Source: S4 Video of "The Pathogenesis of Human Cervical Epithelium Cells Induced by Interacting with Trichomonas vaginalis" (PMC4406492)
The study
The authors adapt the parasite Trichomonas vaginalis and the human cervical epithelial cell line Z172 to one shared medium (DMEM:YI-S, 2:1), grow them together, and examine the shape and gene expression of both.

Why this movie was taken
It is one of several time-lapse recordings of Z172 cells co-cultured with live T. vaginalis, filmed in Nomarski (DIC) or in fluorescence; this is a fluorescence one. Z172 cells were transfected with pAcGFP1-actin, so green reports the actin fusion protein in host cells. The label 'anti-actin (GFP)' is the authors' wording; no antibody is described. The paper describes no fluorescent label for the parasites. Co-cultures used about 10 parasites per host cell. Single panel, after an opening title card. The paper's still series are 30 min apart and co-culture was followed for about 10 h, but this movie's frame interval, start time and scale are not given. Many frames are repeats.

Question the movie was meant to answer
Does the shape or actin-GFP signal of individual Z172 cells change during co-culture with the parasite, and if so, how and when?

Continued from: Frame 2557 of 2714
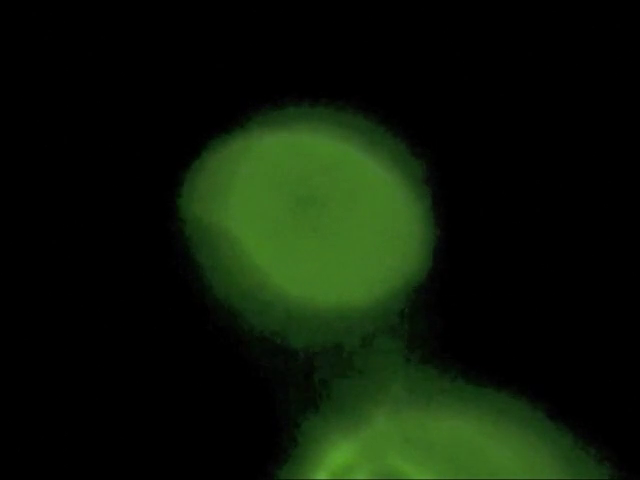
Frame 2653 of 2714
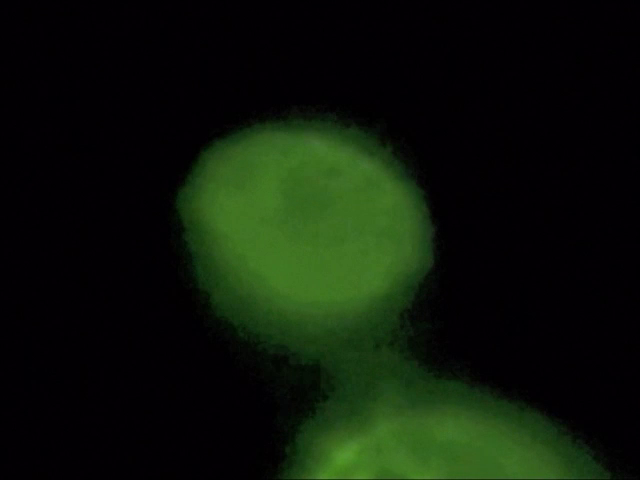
The upper Z172 cell stays quiescent, and the last internal boundary in its actin-GFP gradually disappears. The blunt lobe, until now dimmer than the body and set off by a clear step, evens out with it while the outline hardly moves. Passive relaxation of a cortex without contractile tension, letting cytoplasm level between lobe and body, would do this; renewed contraction would probably have shifted the margin or raised new blebs. Slow defocus could also soften the step.

The dim central area, probably the nucleus, widens slowly instead of vanishing, with a small dark spot, perhaps a vacuole, beside it. This weakens my suggestion of failing compartment barriers: some exclusion of actin-GFP may persist, with thinner overlying cytoplasm or less saturation now revealing it.

Most actin-GFP is retained, so complete lysis remains unsupported; the stillness fits a dying cell without proving apoptosis. The neighbour keeps its actin-rich patch without blebbing, and no parasite is evident.

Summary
Actin filaments and, presumably, myosin keep an epithelial cell spread by balancing protrusion, adhesion and contraction; when contraction dominates, the cell rounds and cytoplasm bursts through weak cortex as blebs, which new actin retrieves. The movie gives no frame interval and jumps near 366 and 1521, so times are frame numbers only. The authors' paired Nomarski recording of the same field shows where the parasites were.

By frame 133 the upper Z172 cell showed a lamellipodium-like sheet, with no parasite in view. A trichomonad settled in the notch by about 206 and by about 321 had spread between the two cells, while their actin-rich neck thinned and actin-GFP moved to the upper cell's base. Small blebs appeared from about 366 and were vigorous by 486. The parasite left by about 471, but blebbing spread over a surviving thin sheet. Another parasite was attached from about 1051 to 1401. Blebs kept forming, gaining bright rims and being reabsorbed; around 1711–1885 contractions apparently threw cytoplasm from side to side.

Blebbing stopped at about 2106. By 2653 the cell was smooth and rounded, with even, dimmer actin-GFP, as if cortical contractility had failed. The neighbour reorganised actin near its tip but never clearly blebbed.

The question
Yes for one cell: its shape and actin-GFP pattern changed in sequence, from spread with a ragged sheet (283), to lobed (955), to a rounded, blebbing body with actin-rich arcs (1711), to a smooth body with diffuse signal (2653). Intensity is less reliable, because saturation, focus, the jumps and late dimming in both cells affect it. Most signal is retained, unlike the authors' cytolysis recording, where a cell loses nearly all of it.

The movie answers only partly. It gives order, but not real time or time since parasites were added. Parasite contact came before blebbing, which fits a trigger, but blebbing then continued for long stretches without an attached parasite and no parasite-free control is shown, so cause is unproven. Apoptosis is plausible but unproven.

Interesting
1. The two cells responded differently, although a parasite also rested against the neighbour until about 640. The neighbour remained unblebbed and formed an actin arc (1711) that later faded to a patch. It may be more resistant, or the wedge between the cells may matter more than touch. I am confident of the difference, but not its cause. Labelled parasites, a caspase reporter and many cell pairs would test it.

2. Blebbing became alternating whole-body contraction, then stopped (1711–2106). Weakening adhesion could free the cortex to oscillate, and ATP depletion could end it. The sequence is clear; the mechanism is a guess. ROCK or myosin inhibition, an ATP sensor and a membrane-impermeant dye would test it, with washout of parasites to see whether stillness is reversible.

3. The weakly fluorescent granular bodies are parasites: each examined cluster coincides with one in Nomarski. They glow on arrival, before touching these cells, and fade while still attached (206–286, 1051–1131). Autofluorescence that bleaches under repeated exposure, or material ingested elsewhere, could explain this. I am confident of their identity, not of the signal's source. Parasites imaged alone and with untransfected hosts would separate these.

